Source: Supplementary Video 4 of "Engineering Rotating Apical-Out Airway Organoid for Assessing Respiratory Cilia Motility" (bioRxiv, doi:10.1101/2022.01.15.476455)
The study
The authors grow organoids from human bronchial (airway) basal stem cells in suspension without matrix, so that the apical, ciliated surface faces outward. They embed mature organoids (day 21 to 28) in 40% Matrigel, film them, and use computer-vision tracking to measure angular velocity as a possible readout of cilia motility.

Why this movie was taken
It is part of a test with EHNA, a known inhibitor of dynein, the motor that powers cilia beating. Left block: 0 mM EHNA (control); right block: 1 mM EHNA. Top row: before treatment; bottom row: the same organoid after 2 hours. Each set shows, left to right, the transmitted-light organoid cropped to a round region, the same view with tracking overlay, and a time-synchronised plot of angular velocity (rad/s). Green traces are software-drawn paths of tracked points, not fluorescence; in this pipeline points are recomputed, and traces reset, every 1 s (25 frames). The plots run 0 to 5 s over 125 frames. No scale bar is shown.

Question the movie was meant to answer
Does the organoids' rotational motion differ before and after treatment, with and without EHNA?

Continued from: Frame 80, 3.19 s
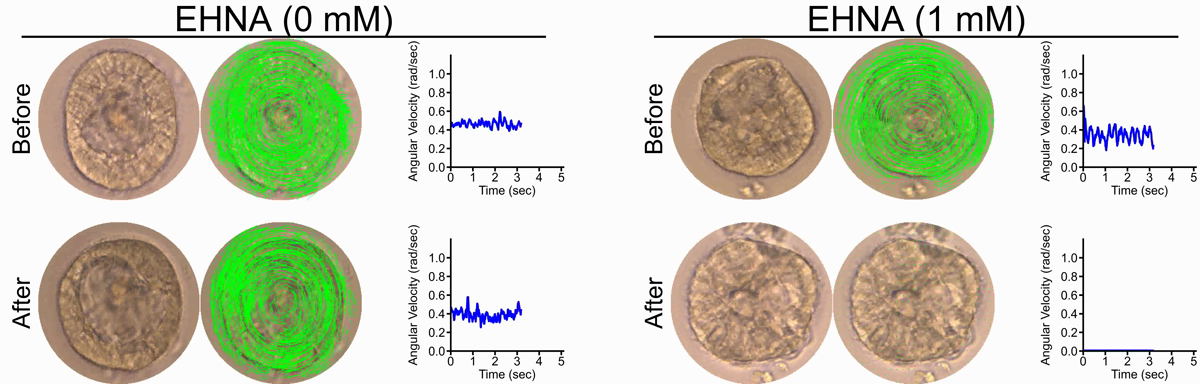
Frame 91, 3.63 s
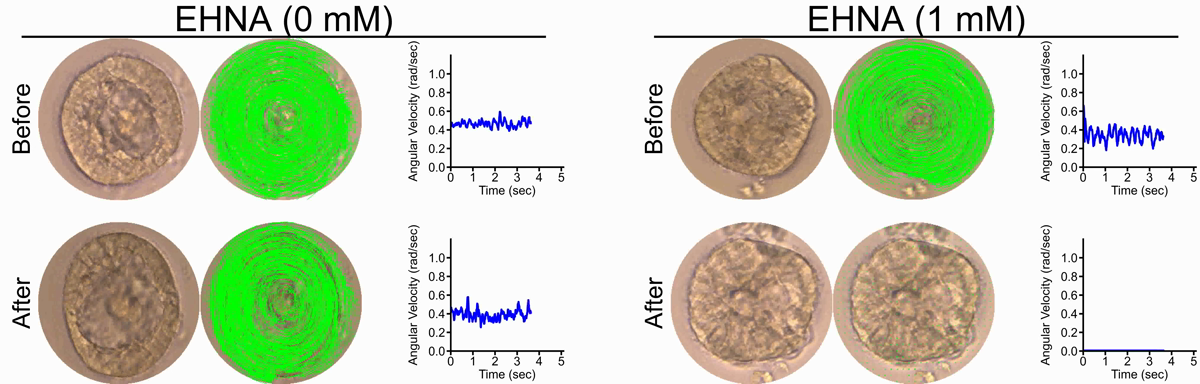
The cilia of the three untreated organoids are probably still supplying steady torque, and the tissues return to earlier views instead of being lastingly reshaped. The first control turns about 108° counterclockwise, from upright oval to nearly round with a broader cavity, a view it last showed one turn earlier. The 2-hour control goes from round back to upright oval. Such recurring changes fit a tilted spin axis better than contraction.

On the pre-drug EHNA-group organoid, a small protrusion travels clockwise from the top to the upper right, roughly 20° in 0.16 s, where its plot predicts about 3°. The first control outruns its plot by more, about ninefold here, so playback speed alone cannot account for both; tracking probably underestimates the faster, tilted rotation more strongly.

The 2-hour control's brief peak near 0.55 rad/s subsides to about 0.4, the first control stays near 0.45 to 0.5, and the pre-drug organoid keeps swinging between 0.2 and 0.4, so no lasting change in drive is evident. The raw view of the EHNA-treated organoid shows only about 5° of drift so far, so its near-zero reading is not simply failed tracking.

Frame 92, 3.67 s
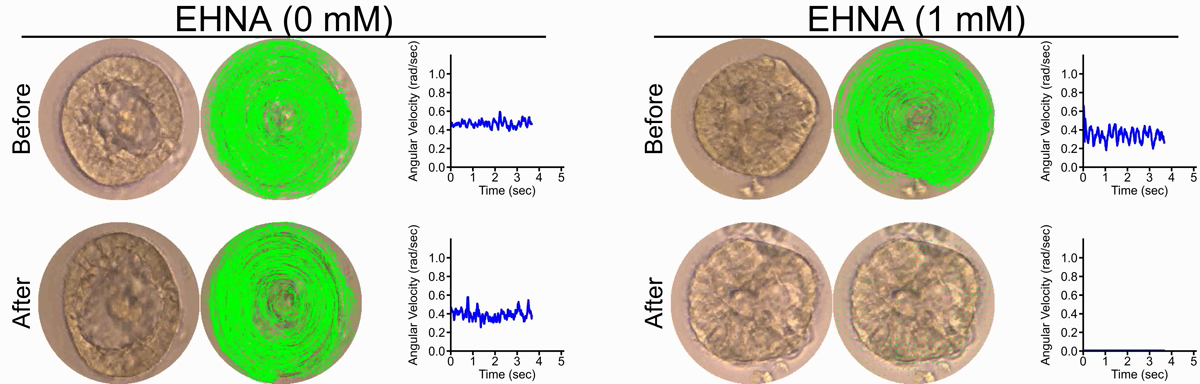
The cilia of the three untreated organoids are probably still supplying steady torque, and this single step shows how firmly the first control's cells are coupled. Bright cells in its lower-right wall and an angular edge of its cavity both shift counterclockwise by a similar small amount, so the inner and outer parts of the epithelium turn together with little shear. This continues its earlier direction with no sign of rocking. The shift looks like several degrees, against the roughly 1° its plot predicts, although one frame is too short for a good estimate. The cavity edge also looks sharper, perhaps from slight tilt or focus.

The 2-hour control and the pre-drug EHNA-group organoid change only slightly. Plotted speeds stay near 0.45, 0.35 to 0.4 and 0.3 rad/s, so ciliary drive shows no clear change. The EHNA-treated cells remain fixed at near-zero velocity.

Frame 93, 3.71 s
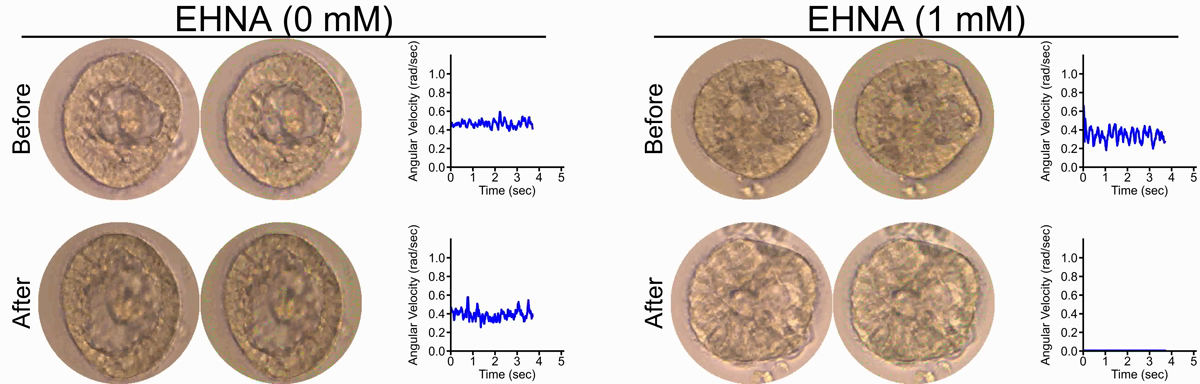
The cilia of the three untreated organoids are probably still supplying steady torque, since their plotted speeds cross a fourth software reset without a spike, ending near 0.45 rad/s in the first control, just under 0.4 in the 2-hour control and roughly 0.3 in the pre-drug EHNA-group organoid.

The first control's outline and cavity change in this single step, and the pre-drug organoid's corner now points to the right. As at earlier resets, skipped images explain this better than a ciliary surge or sudden deformation. Debris beside the pre-drug organoid stays near its lower edge while the tissue reorients, so the epithelium has turned relative to its gel, rather than the whole view having rotated.

The 2-hour control remains an upright oval, its continuous wall enclosing a broad cavity with central debris. The EHNA-treated cells keep the same arrangement across this fourth break. They have drifted only about 5° since the start, as expected if net ciliary torque is nearly gone, though near-stillness alone cannot tell stopped cilia from uncoordinated ones.

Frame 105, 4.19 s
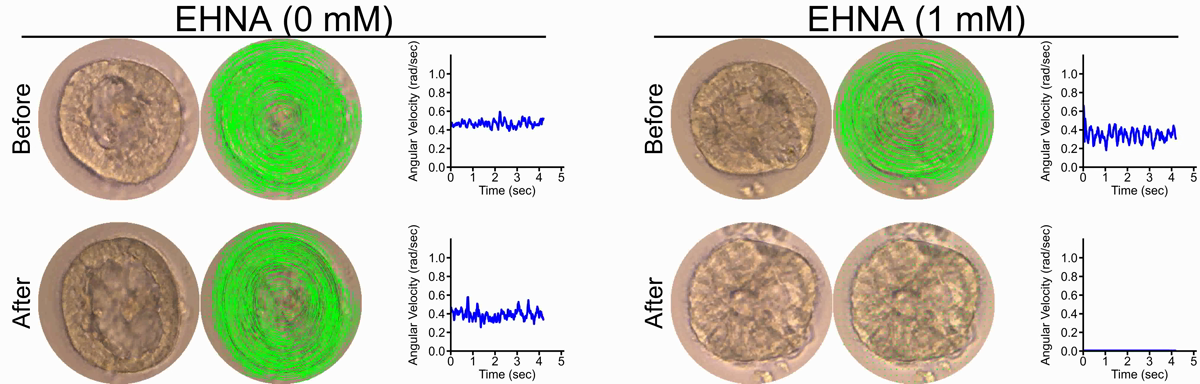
The cilia of the three untreated organoids are probably still supplying steady torque in the same directions. The first control's flattened edge moves counterclockwise toward the lower left as the upright oval tips over, while the pre-drug EHNA-group organoid's dark internal patch and corner swing clockwise by about 40°. Both directions match earlier intervals, so each tissue probably keeps a stable net stroke bias.

The first control turns by about 115°, against about 13° predicted, and repeats its view at 0.40 and 1.69 s. Its cavity becomes narrower and off-centre, and the 2-hour control's wall looks thicker, as tilted rotation would produce. Particles just outside both controls drift counterclockwise too, by about 25 to 30° in this interval, slower than the tissue beside them. Fluid or mucus near the surface is therefore probably carried along, in line with spinning in a yielding pocket.

Plotted speeds stay near 0.45 to 0.5, 0.3 to 0.4 and 0.25 to 0.45 rad/s. The EHNA-treated cells have crept only about 6° since the start.

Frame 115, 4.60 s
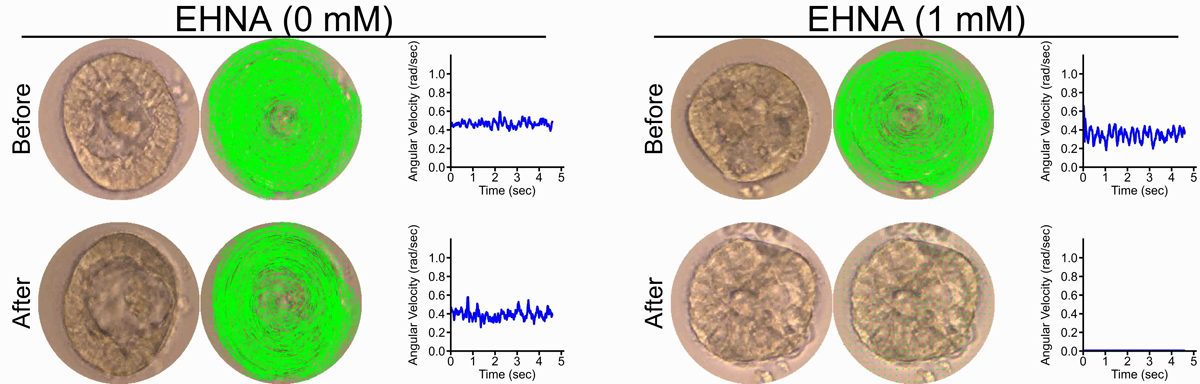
The cilia of the three untreated organoids are probably still driving rotation about stable axes, tilted in the controls. The first control turns another 105°, its outline passing through a round view to an upright oval, and its wall shows crisp, radially elongated cells. This matches its views near 0.77 and 3.27 s, not the compact-ring view of 1.33 s. The 2-hour control rounds up, then elongates again. The turning tissue is probably presenting different sections of itself rather than contracting.

On the pre-drug EHNA-group organoid, a small bump travels clockwise down the right side; the tissue turns about 58°, against about 8° predicted. Debris just below stays put, so the tissue turns relative to its gel.

Plotted speeds near 0.45, 0.4 and 0.35 rad/s show no clear fatigue. The images suggest a larger control decline than the plots, however: the 2-hour control needs about 2.0 s per turn, against 1.3 s before. The EHNA-treated cells have drifted only about 6°, so time in gel could explain some slowing but little of that loss. Dynein block is the likely cause, but one organoid per condition cannot exclude toxicity.

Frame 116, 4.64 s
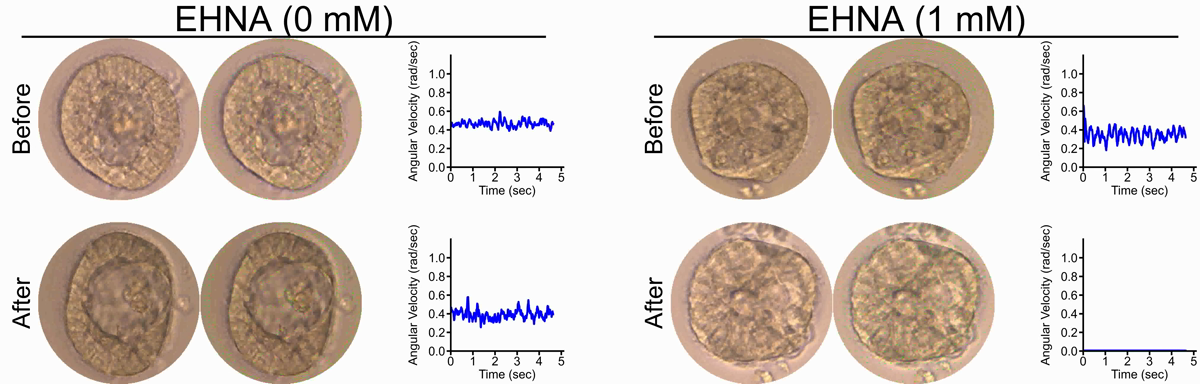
The cilia of the three untreated organoids are probably still supplying steady torque, since plotted speeds cross this fifth software reset without a spike, near 0.45 rad/s in the first control, 0.4 in the 2-hour control and 0.35 to 0.4 in the pre-drug EHNA-group organoid. As before, the first control's sudden loss of its upright oval outline and the pre-drug organoid's reoriented edges fit skipped images better than a change in the cells.

With its traces cleared, the 2-hour control shows an off-centre cavity, with a tall columnar wall at the top and left and a much thinner one on the right. If that asymmetry is real rather than an oblique section, some of the changing wall thickness I attributed to tilt may be flat rotation of an uneven wall. The particle just outside this organoid has been drifting counterclockwise with the spin, more slowly than the tissue, so its immediate surroundings are partly carried along.

The EHNA-treated cells keep the same pattern across this break too, consistent with lost ciliary propulsion.

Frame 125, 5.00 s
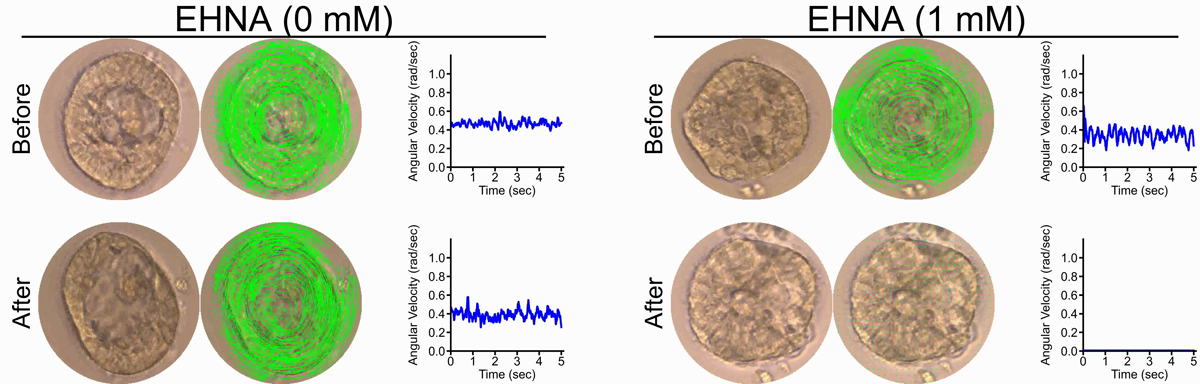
The cilia of the three untreated organoids are probably still propelling their tissues as the plots end. The pre-drug EHNA-group organoid's corner swings clockwise from lower left to left, by nearly 50° against about 7° predicted, so absolute rates stay unresolved. The 2-hour control's long axis tips counterclockwise, and a particle outside drifts the same way more slowly. Its cavity becomes less distinct, which flat rotation of an uneven wall alone would not do, so tilt or focus probably contributes too.

Final plotted dips, to roughly 0.25 rad/s in the 2-hour control and 0.2 in the pre-drug organoid, resemble earlier fluctuations. Over 5 s the plotted control averages about 0.47 before and 0.39 after 2 hours, but its time per turn lengthens from 1.3 to 2.0 s, a fall of nearly 40%. The EHNA-group organoid goes from about 0.34 rad/s to essentially zero on the plot. Its treated cells are not quite still: they creep about 5 to 7° counterclockwise, against nearly two clockwise turns before the drug. Loss of dynein-powered propulsion is the likeliest explanation, but beating was never resolved, so uncoordinated strokes, higher drag or toxicity cannot be excluded.

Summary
Airway organoids with outward-facing cilia can propel themselves. In motile cilia generally, axonemal dyneins power beating. If strokes share a net direction, the reaction from the surroundings spins the tissue. Here, three untreated epithelia turned throughout. Plotted speeds averaged about 0.47 rad/s in the control before, 0.39 after 2 hours, and 0.34 in the EHNA-group organoid before treatment. The tissues turned seven to ten times faster than that on screen: one turn took about 1.3, 2.0 and 2.5 s. The same views returned once per turn (0.00, 1.33, 2.62 s in the first control), so shape changes reflect rotation about a tilted axis in the controls better than contraction. Particles close to the controls drifted with the spin, while debris beside the pre-drug organoid stayed put. After EHNA the epithelium stayed coherent and nearly stopped, creeping only about 5 to 7° in 5 s. Lost ciliary propulsion is the likely reason, though cilia were not resolved. Views jumped at software resets because images were skipped, and absolute rates stay uncertain.

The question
Yes: rotation differs strikingly with EHNA. The treated organoid's plot falls from about 0.34 rad/s to essentially zero, and in the images from nearly two turns to a few degrees, roughly 1% of the earlier rotation. The control keeps spinning in the same direction. Its plot falls about 17%, but its time per turn suggests a loss nearer 40% if both recordings share one time base, so the control is not unchanged. The frames at 1.33, 2.62, 3.67 and 5.00 s show this. The raw views confirm that the treated organoid really has almost stopped, so the zero is not failed tracking.

The movie answers the rotation question clearly for these two organoids, but only partly supports rotation as a readout of cilia motility. Beating is unseen, there is one organoid per condition, and uncoordinated strokes, higher drag or toxicity could also stop rotation. The plotted speed also seems to compress differences between organoids.

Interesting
1. The control turns counterclockwise before and after 2 hours, the pre-drug EHNA-group organoid clockwise. Stroke bias may arise independently in each organoid and then persist, or they may be viewed from opposite ends. I am sure of the directions, unsure of the cause. In related airway tissues, placing active and immotile regions differently changes how they move (PMC11888266). Test: film many organoids from known sides and map basal-body orientation.

2. Both control recordings look oval only when upright and nearly round in between, twice per turn, with different cavity views on opposite faces. This suggests a tilted axis, perhaps from uneven ciliation, or a soft tissue squeezed by an oval gel pocket. Confidence in out-of-plane motion is fairly high, in its cause low. Test: fast volumetric imaging, then staining the same organoids for acetylated tubulin.

3. EHNA-treated tissue creeps counterclockwise, opposite to its spin before the drug and too slowly for the plot to show. It may be residual uncoordinated beating, or passive settling or gel relaxation. I am sure of the drift, unsure of the cause. Test: high-speed imaging of cilia and outside beads across EHNA doses and gel stiffnesses, followed by washout with viability staining.

